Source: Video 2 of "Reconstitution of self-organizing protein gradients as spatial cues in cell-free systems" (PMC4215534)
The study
The authors put purified E. coli division-site proteins into microfabricated PDMS compartments lined with a supported E. coli lipid membrane, and test how compartment shape affects where the proteins go. There are no living cells. MinD is a membrane-binding ATPase; MinE stimulates its ATP hydrolysis.

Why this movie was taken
It is part of a series in which compartment length is varied at constant width. These are the shortest, 12 µm long and 10 µm wide (aspect ratio 1.2), about 10 µm deep, flat-bottomed and open to air at the top. They hold MinD and MinE (about 1 µM each before the buffer was reduced) with ATP. The grey signal is MinE, 10% labelled with Alexa 488; MinD is unlabelled. Confocal time-lapse, focal plane typically at the compartment bottom. Six separate movies, one compartment each, are stitched into 2 columns by 3 rows. About 17 min over 200 frames (roughly 5 s per frame, calculated). No clock or scale bar is visible.

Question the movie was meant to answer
How is MinE signal distributed over time in compartments that are nearly as wide as they are long?

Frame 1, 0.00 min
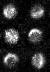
Each compartment is a cell-sized, membrane-lined chamber in which MinD and MinE, fuelled by ATP, can organise themselves with no living cell involved. From other work, ATP-bound MinD dimerises, inserts into the membrane and cooperatively recruits more MinD as well as MinE. MinE then triggers hydrolysis, MinD drops off, and it must exchange ADP for ATP in solution before it can rebind. This delay, with fast diffusion in the buffer and slow diffusion on the membrane, lets protein zones move. In rod-shaped E. coli they oscillate from pole to pole, keeping division inhibition away from midcell. Here length barely exceeds width, so geometry offers only a weak axis, and the test is whether the proteins still find one, circulate, or spread evenly.

The reaction is already running and most compartments have broken symmetry. MinE hugs one side of the wall as a crescent in at least three of them, probably marking membrane rich in MinD, while another carries an oblique band and one is filled almost throughout. The crescents face different directions, so the compartments share no common orientation or phase. The fine speckle is largely compression, and one frame cannot show whether these zones are travelling, oscillating or static.

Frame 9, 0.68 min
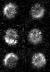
The MinE zones are dynamic: they gather against one wall, dwell there, then break up. In the left middle compartment, MinE clears from one half and condenses over about 35 s into a cap on the lower wall; the oblique band at upper right likewise settles into a wall crescent, then dims. The right middle crescent holds its place for over 30 s, then disperses within about one frame, while the lower right one fades more gradually. Slow gathering and sometimes abrupt loss would fit MinE building up on a shrinking MinD zone until hydrolysis outpaces rebinding; the even haze left behind is probably released MinE plus some rebinding to the floor.

The "filled" and "banded" compartments therefore now look like phases of a similar cycle rather than separate states. Most crescents stay put instead of sliding round the wall, which argues against steady circulation. At upper left MinE spreads, lingers low, then reforms a crescent at the upper left wall. No clear switch to an opposite wall is visible yet, so oscillation remains unproven.

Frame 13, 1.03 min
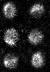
MinE now changes sides, the first clear evidence of alternation. At upper right, the lower right crescent dissolves into an even haze within about 5 s. A band then forms across the compartment and moves into the upper half over the next 10-15 s, leaving the lower half dim. Probably the MinD released there exchanged its nucleotide, rebound where MinE was scarce and drew MinE after it. One switch is not yet a sustained oscillation.

At lower left, MinE leaves the crescent from one end: the zone recedes along the upper wall, concentrates on the left wall, and then spreads into the lower half within one frame. That asymmetric retreat weakens my earlier argument against circulation, as this zone may be partly turning.

The upper left crescent persists, and the left middle cap fades slowly as its far half fills in. At right middle, MinE stays nearly even at first, then weakly favours the lower half from about 0.85 min, opposite its lost crescent, perhaps a second switch beginning. The compartments thus remain out of step, each running its own reaction.

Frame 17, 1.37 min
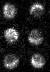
MinE repeatedly follows the same sequence: it switches sides quickly, then a front sweeps slowly toward the receiving wall. At left middle, the lower cap evens out within 5 s and MinE fills the upper half within about another 5 s, leaving the former cap region dim. This is a second clear change of side.

At upper right, the band retreats over about 20 s into a crescent on the upper wall. At lower left, an oblique MinE band crosses the lower half toward the lower right wall, away from its earlier upper left position, so crossing now explains this compartment better than the turning I suggested. The band is probably the MinE-rich trailing edge of a shrinking MinD zone, like the E-ring in cells, stripping MinD as it advances.

Right middle now gathers MinE clearly in its lower half, opposite the crescent it lost near 0.65 min, so it too has changed sides. Lower right breaks its even state and clears its upper half, while upper left only fades gradually. Sides and timing still differ between compartments, and no full return cycle is established yet.

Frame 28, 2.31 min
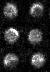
MinE completes its first clear return trip, so at least one compartment now shows back-and-forth oscillation. At lower left, the band shrinks to a crescent on the lower right wall, evens out, and within about 10 s MinE refills the upper half and left wall, the side it left near 1 min. The stay on one side lasted roughly 70 s, suggesting a full period of about 2 min or slightly more.

Most of each half-cycle is the slow phase. At left middle, MinE condenses into a crescent that narrows over about 45 s toward the upper right wall, probably tracking a shrinking MinD zone, while the opposite half slowly brightens. The upper right crescent also persists.

At right middle, the lower crescent shrinks, then disperses between 2.14 and 2.31 min. At lower right, MinE evens out, then becomes patchy in the upper half, possibly starting a switch. At upper left, MinE passes from the left wall via the lower side to the right, partly as an oblique band, so crossing and turning are hard to separate there.

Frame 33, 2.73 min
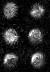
MinE now returns in three more compartments, so alternation is not a peculiarity of the lower left one. At left middle, the upper right crescent shortens as the opposite half brightens, then vanishes between 2.48 and 2.56 min. MinE spreads almost throughout and over about 10 s begins to favour the lower left half, roughly 80 s after it left the lower wall. At upper right, the crescent fades more gradually, and by 2.73 min MinE occupies the lower half, ending a stay of about 105 s. The brightening before collapse suggests that released MinD is already rebinding opposite while the old zone is being stripped, priming the next site.

Right middle gathers MinE toward its upper left wall, near its first crescent and away from its later lower one, so it is returning too. Lower right has completed the suspected switch, with MinE settling on the upper left wall. Lower left remains in its slow phase. Upper left looks almost even but keeps a faint gain toward the upper right, possibly a continuation of its turn. The compartments stay out of phase, and the return at left middle is along an oblique axis, consistent with weak geometric guidance.

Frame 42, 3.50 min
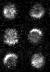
Four of the six compartments are now in the slow phase, with MinE condensing against a wall. At upper right, MinE forms an oblique band across the lower half that withdraws to the lower wall within about 30 s. At left middle, a broad lower zone narrows the same way, ending on the wall where its cap sat near 0.7 min; the axis is thus less oblique than the start of this return suggested. By 3.50 min its edge softens as the upper half fills, perhaps approaching release.

At right middle, MinE tightens into a sharp crescent whose centre shifts from the upper left to the upper wall, so some turning accompanies the inward-to-wall sweep. A weakly guided MinD zone could shrink unevenly like this. Lower left keeps its upper left crescent.

At lower right, MinE does not collapse in place: between 3.33 and 3.50 min the crescent slides down the left wall and an oblique band appears in the lower left part, so this zone is turning counterclockwise. At upper left, only a weak gain drifts from the upper right over the upper side toward the left wall, the same sense as its earlier turn, though it is faint enough to need confirmation.

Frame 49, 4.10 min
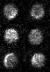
MinE makes its third clear switch at left middle, so this compartment now shows a full oscillation cycle. Its lower zone shrinks to a remnant by 3.93 min while the rest brightens, then MinE fills the upper half by 4.02 min. It last moved there near 1.3 min, giving a period of about 2.7 min. Lower left has kept its crescent for over 100 s, so my 2 min estimate was too short as a general value.

At right middle, MinE's crescent shortens as haze builds elsewhere, then is largely lost between 3.93 and 4.02 min. This again fits MinE stripping the last MinD while released protein rebinds across the floor. The upper right crescent weakens more gradually.

Two compartments turn counterclockwise. At upper left, MinE passes from the left wall along the lower side toward the lower right over about 30 s, repeating its earlier path. At lower right, a MinE band sweeps from the lower left along the lower wall to the right wall in about 25 s, fades there near 4.0 min, and MinE then rises again toward the upper left. A nearly equal-sided chamber probably fixes the axis too weakly to stop a zone from sliding along the wall.

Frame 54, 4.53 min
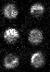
MinE switches sides in two more compartments, and both now close a full cycle. At upper right, the lower crescent fades to haze by 4.19 min. MinE then gathers in the upper half from 4.27 min, where it last arrived near 1 min, giving a period of about 3.2 min.

At lower left, the crescent shortens toward its lower left end while the far side brightens. By 4.36 min an oblique MinE band crosses the lower half, and the upper left is dim. This repeats the uneven retreat and crossing seen near 1 min, so the path is reproducible here. Its two stays are unequal (about 2 min upper left, 70 s opposite), so weak geometry evidently does not guarantee symmetric alternation.

At lower right, MinE narrows from a broad zone into an upper left crescent within about 20 s, probably tracking a shrinking MinD zone. Left middle begins the same slow condensation upward. Upper left fades toward evenness; right middle stays nearly even, without choosing a side.

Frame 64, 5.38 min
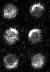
MinE returns to nearly the same wall at right middle, so strict alternation no longer holds there. After staying nearly even for about 45 s from 4.1 min, it brightens at the upper left from 4.95 min and tightens into a sharp crescent by 5.38 min, beside where its last one sat. Released MinD probably rebound diffusely, without a dominant opposite zone, before the old wall won again. A weak or out-of-focus opposite zone could also explain this.

Lower right repeats its counterclockwise turn: the upper left crescent fades by 4.95 min, MinE reappears low on the left wall by 5.13 min, forms a band across the lower half, and reaches the lower right by 5.38 min. Left middle narrows MinE to an upper right remnant while the rest brightens, repeating its earlier approach to release. Upper right and lower left condense slowly onto their receiving walls, as in earlier cycles, so those axes are reproducible.

At upper left, MinE briefly favours the left wall, then the lower half, tentatively repeating its own counterclockwise path.

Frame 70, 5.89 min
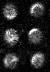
MinE returns in two compartments on schedule, confirming that their oscillations are sustained. At left middle, the upper right remnant disperses within about 5 s and MinE stays almost even for 15-20 s before the upper right clears, leaving MinE toward the lower left. The same collapse came near 2.5 min, giving a period of about 2.9 min. The even interval is probably released MinD rebinding across the floor, with MinE following, before one side wins.

At lower left, the crescent fades to haze by 5.81 min; within one frame MinE forms an oblique band across the upper half and along the left wall, as near 2.3 min. That puts this cycle at about 3.5 min.

At lower right, MinE moves from the lower wall to the right, fades there near 5.7 min and re-forms at the upper left by 5.89 min, about 100 s after it last did so. This lap is not smooth, because the zone rests at the upper left and nearly vanishes on the right. Right middle's crescent shortens as haze builds, so release may be near, while upper right persists. At upper left, MinE condenses on the lower wall rather than moving on to the right, weakening the turning interpretation.

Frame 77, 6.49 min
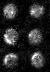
MinE is released from two old zones while three other compartments gather it against a wall. At right middle, the upper left crescent shortens from its right-hand end, then collapses between 6.15 and 6.32 min into an almost even haze. No opposite zone follows within 10 s; only a small patch appears on the left wall, so the next site is undecided, as after its last collapse.

At upper right, the crescent weakens by 6.32 min, MinE evens out, and by 6.49 min a band crosses the compartment with the top dimmer. This looks like the start of a switch to the lower half, last entered near 2.7 min, which would make this cycle about 3.7 min.

Lower left repeats its band-to-crescent sweep onto the upper left wall within about 25 s, and left middle condenses along the lower left wall, probably as MinE strips the inner edge of MinD zones. Lower right re-forms its upper left crescent over persistent haze, so that wall remains favoured. Upper left loses its lower wall zone and evens out.

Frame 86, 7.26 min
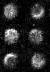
MinE completes the switch suspected at upper right. Its oblique band drifts through the lower right half and, by about 7.2 min, has become a crescent on the lower right wall, so the front again takes roughly 40 s to reach the receiving wall. MinE last entered this half near 2.7 min, giving a cycle of about 3.8 min.

At left middle, the crescent shrinks to a lower left remnant while the rest brightens. MinE evens out by 7.18 min and favours the upper half by 7.26 min, about 3.2 min after it last moved there. Successive cycles thus look longer at left middle, upper right and lower left. Falling ATP, rising ADP or evaporation from the open chambers could cause this, but few cycles have been measured.

Right middle loses its left wall patch and stays nearly even for over 45 s, again without an opposite zone. At lower right, the upper left crescent disperses by about 6.8 min; MinE then weakly favours the lower right and slides to the lower wall by 7.26 min. That is the clockwise sense, the reverse of its earlier turns, so the crossing may have reset the direction. Lower left keeps its crescent, and upper left remains almost even.

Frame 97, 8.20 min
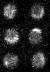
MinE now travels clockwise round the wall in two compartments, so my early argument against circulation no longer holds. At lower right, the zone passes from the lower side via the left and upper walls to the right within about 55 s, without the rest at the upper left or the gap on the right that marked its counterclockwise turns. At left middle, MinE stays nearly even until about 7.7 min, then favours the upper right, moves to the right wall and broadens along the lower side by 8.20 min, without its usual slow condensation upward. Upper left repeats its left-to-lower path, the opposite sense, then evens out. Probably MinD rebinds just ahead of a MinE-rich edge, and a nearly equal-sided floor barely penalises turning in either sense.

Right middle ends its even state and tightens MinE onto the upper wall, again near its former site, so that wall seems favoured. At lower left, the crescent shortens and collapses to a lower left remnant as haze builds, repeating its approach to release. The upper right crescent slowly dims.

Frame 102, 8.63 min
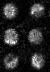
MinE changes sides again in the two compartments with the most reproducible axes, and both cycles have lengthened further. At upper right, the crescent fades to haze by 8.46 min. Within about 5 s MinE forms an oblique band, then fills the upper half, about 4.3 min after it last moved there (3.2 min for the cycle before). At lower left, the remnant disperses and an oblique band crosses the lower right half by 8.54 min, a cycle of about 4.1 min. The same crossing path with slower timing suggests that reaction rates or protein levels are drifting while geometry still guides the zones.

Right middle's crescent narrows, then vanishes between 8.37 and 8.46 min, again leaving haze. Its collapses have come roughly every 2 min, so MinE behaves there more like a recurrent pulse at a favoured wall than an alternation.

Lower right shifts MinE from the right via the lower right and lower side toward the left without a break, continuing its clockwise turn past a full lap. At left middle, MinE condenses onto the lower wall, ending its turn. Upper left stays almost even.

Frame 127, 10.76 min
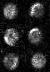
MinE rotates steadily at lower right: the crescent runs clockwise through every position on the wall, with successive laps of about 67-70 s. A turning zone needs no full collapse, because MinD probably rebinds ahead while MinE strips the rear. At left middle the turning is interrupted. The zone fades at the lower wall by 8.97 min, MinE rises weakly in the upper half by 9.31 min, then a crescent passes clockwise along the upper wall to the right, lower and lower left walls by 10.76 min. It returns to the lower wall after about 1.8 min, with part of each round passing through a nearly even state rather than as a moving crescent.

The two alternating compartments are slower still. At upper right, MinE stays on the upper left wall for over 2 min. Lower left holds MinE at the lower right equally long (70 s at first), with haze building opposite by 10.76 min, perhaps priming release.

Right middle stays even until about 9.74 min, then again condenses MinE onto its favoured upper wall. Upper left gathers a distinct crescent on the lower left wall from about 9.4 to 10.0 min and loses it without an opposite zone, much as it did two minutes earlier.

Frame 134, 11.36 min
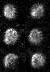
MinE completes another switch in the lower left compartment, and the slowing there continues. The lower right remnant evens out by 10.85 min. An oblique band then leaves the lower right half dim by 11.11 min and starts withdrawing toward the upper left wall. MinE last entered that half near 5.9 min, so this cycle took about 5 min, against 3.5 min for the one before. Its stays are also no longer clearly unequal, because the lower right one has grown from 70 s to about 2.7 min.

At upper right, MinE shrinks to a lower left remnant while the far side brightens, probably as released MinD rebinds there before the switch. Right middle's crescent disperses within about 10 s near 10.9 min, again leaving haze, so its pulses still recur every 2.2-2.5 min.

Lower right moves MinE from the lower wall up the left wall in about 25 s, part of its steady clockwise rotation. At left middle, the zone stalls at the lower left and fades as the rest brightens, as it did at the lower wall near 8.9 min, so turning there remains intermittent. Upper left remains almost even until a slight left-wall gain at the end.

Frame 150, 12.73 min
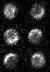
MinE keeps rotating clockwise at lower right, passing from the upper left via the right and lower walls to the left, then onto the upper wall. Each turn now takes about 72-77 s, slightly longer than the 67 s of a few laps ago. At left middle, MinE instead stays almost even for about 50 s, then forms a crescent on the right wall that moves to the lower right by 12.73 min, so clockwise travel resumes from an even state.

At upper right, MinE switches by 11.62 min and its band withdraws to the lower right wall, about 5 min after it last began this crossing (about 3.7 min before). Lower left sharpens its upper left crescent.

Upper left gathers a distinct lower left crescent by 11.62 min and loses it by 12.30 min without an opposite zone, about 2 min after the previous one, so its pulsing now matches right middle's; right middle itself re-forms its favoured upper crescent. The same proteins thus sustain alternation, rotation and pulses, probably because small differences in concentration or wall shape decide where weak geometry cannot.

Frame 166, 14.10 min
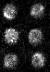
MinE completes another clockwise lap at lower right, moving from the upper wall via the right and lower side to the left wall, then to the upper right by 14.10 min. A lap now takes about 75-80 s, so rotation persists, perhaps slightly slower. Left middle does not sustain its turn: MinE reaches the lower wall, fades there by 13.41 min and stays almost even, so rotation in this compartment is only intermittent.

Pulsing recurs at the favoured walls. At right middle, MinE tightens into a shorter upper crescent, then disperses between 13.41 and 13.67 min, about 2.6 min after its last collapse. Upper left rebuilds its lower left crescent about 2 min after the previous one.

Both alternating compartments release late. Upper right's crescent fades, and by 14.10 min an oblique band begins the switch to the upper half, a cycle of about 5.5 min against 4.3 min before. Lower left loses its crescent between 13.84 and 14.10 min, leaving haze and a weak lower left remnant. Slower nucleotide turnover or declining active protein could explain this.

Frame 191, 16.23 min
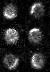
MinE still alternates, rotates or pulses depending on the compartment, and both alternators have just changed sides while slowing further. At lower left, an oblique band forms by 14.44 min and withdraws to the lower right wall by about 15.2 min, where its crescent persists. MinE last began this crossing near 8.5 min, so the cycle is now almost 6 min, against 4.1 min before. At upper right, the band similarly becomes an upper left crescent. The sweep now takes about 50-60 s, against about 30 s at upper right early on, so front and dwell have both stretched; slower stripping and slower rebinding of MinD would both fit.

Lower right completes another clockwise lap in about 80 s, so rotation slows too, though less. Right middle stays even until about 15.2 min, then condenses MinE onto its favoured upper wall; upper left rebuilds its lower crescent about 2 min after the last, again without an opposite zone. At left middle, MinE gathers into a clear lower wall crescent from about 15.2 min, with only a brief lower right lead-in, then fades by about 16 min. Its intermittent zone therefore still forms there, but now with little visible travel round the wall.

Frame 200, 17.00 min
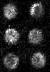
MinE keeps rotating at lower right: its crescent moves from the lower left wall over the top to the right wall in about 45 s without collapsing. That is roughly half a lap, matching the recent pace of about 80 s, and fits MinD rebinding ahead while MinE strips the rear.

The two pulsing compartments release theirs instead. At right middle, the upper crescent shortens and is gone by 16.49 min, about 2.9 min after its last collapse, so pulsing is slowing too. At upper left, MinE shrinks to a lower left remnant and evens out by 17.00 min. Neither forms an opposite zone.

Upper right holds its crescent, while at lower left the crescent weakens as haze builds opposite, perhaps nearing release. Left middle stays without a clear zone after its lower crescent faded. Near the movie's end, an almost equal-sided floor thus permits alternation, rotation and pulsing, without imposing one shared axis; local differences in protein level or membrane probably decide between them.

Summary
MinD and MinE probably pattern the membrane by the cycle known from other work: ATP-bound MinD binds cooperatively, MinE follows and stimulates hydrolysis, and released MinD must exchange its nucleotide before rebinding. Here MinE gathers as bands or zones that shrink into wall crescents over tens of seconds, then disperses, often within 5-10 s, as signal rises elsewhere. This fits MinE stripping MinD zones, although MinD is unseen.

Symmetry is already broken at 0 min. MinE first changes sides near 1 min, and full cycles are established by 4-4.5 min. Upper right and lower left alternate throughout, their cycles lengthening from about 3.4 to 5.6 min and 3.3 to 5.8 min. Left middle alternates until about 7 min, then turns clockwise intermittently, with a last lower crescent near 15.5 min. Lower right first turns counterclockwise with rests (about 100 s per round), then reverses near 6.8 min and rotates clockwise for the rest of the movie, laps slowing from about 67 to 80 s. Right middle alternates once, upper to lower to upper, then pulses at its upper walls. Upper left turns counterclockwise until about 5 min, then pulses at its lower or lower left wall about every 2 min.

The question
MinE is usually unevenly distributed, but no single pattern or shared axis prevails. It alternates between opposite sides, circulates, or pulses on one wall, with nearly even intervals between. Lower left shows alternation: upper left at 2.73 and 5.89 min, lower right at 10.76 min. Right middle shows its recurring crescent at 0, 5.89 and 10.76 min, and an even state at 17.00 min. Lower right's clockwise rotation needs the sequence from about 7 to 17 min. The two lasting alternators use an axis about 30° off the slightly longer dimension. Averaged over time, MinE dips at the centre along both length and width in every compartment (partly perhaps because side walls add signal), so no one axis is marked.

In the companion movie, the compartments checked (about 19-35 µm long) all alternate regularly from end to end, so the variability belongs to the short shape. In fully enclosed chambers, rotation is likewise the majority pattern at small aspect ratio and rare above about 2.8 (PMC5217063). The limits here are six compartments and one focal plane. Phase differences mean little because the movies were recorded separately.

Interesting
1. Everything slows: alternation about 1.7-fold, the band's sweep by a similar factor, rotation only about 1.2-fold. Half-cycles in the longer compartments also lengthen, from about 0.8 to 1.2 min, so a drift in the shared chemistry is likelier than a property of this shape. Falling active MinD, a changing MinE:MinD ratio, ADP build-up or evaporation could do it. I am confident of the slowing, not the cause. ATP regeneration, sealed chambers and protein titrations would test it.

2. Left middle, right middle, upper left and lower right change mode within one run, and lower right even reverses its handedness. Several modes may therefore be accessible at this shape, with drift or noise selecting between them. A MinE membrane-binding mutant showed comparable mode diversity and occasional switching within one longer compartment (PMC5473585). I am confident for lower right, less for upper left, where the early turn is faint. Longer recordings, repeated runs in the same compartment and controlled concentration steps would test this.

3. Right middle and upper left pulse without a visible opposite zone. Depth nearly matches length, so MinE may alternate vertically or obliquely with membrane outside the focal plane; a local membrane bias is another explanation. Total signal in each compartment varies only about 3% and shows no clear dip between pulses, which gives the vertical idea no support. I am confident of the recurrence. Fast z-stacks with labelled MinD, shallower chambers and membrane-uniformity imaging would separate these.

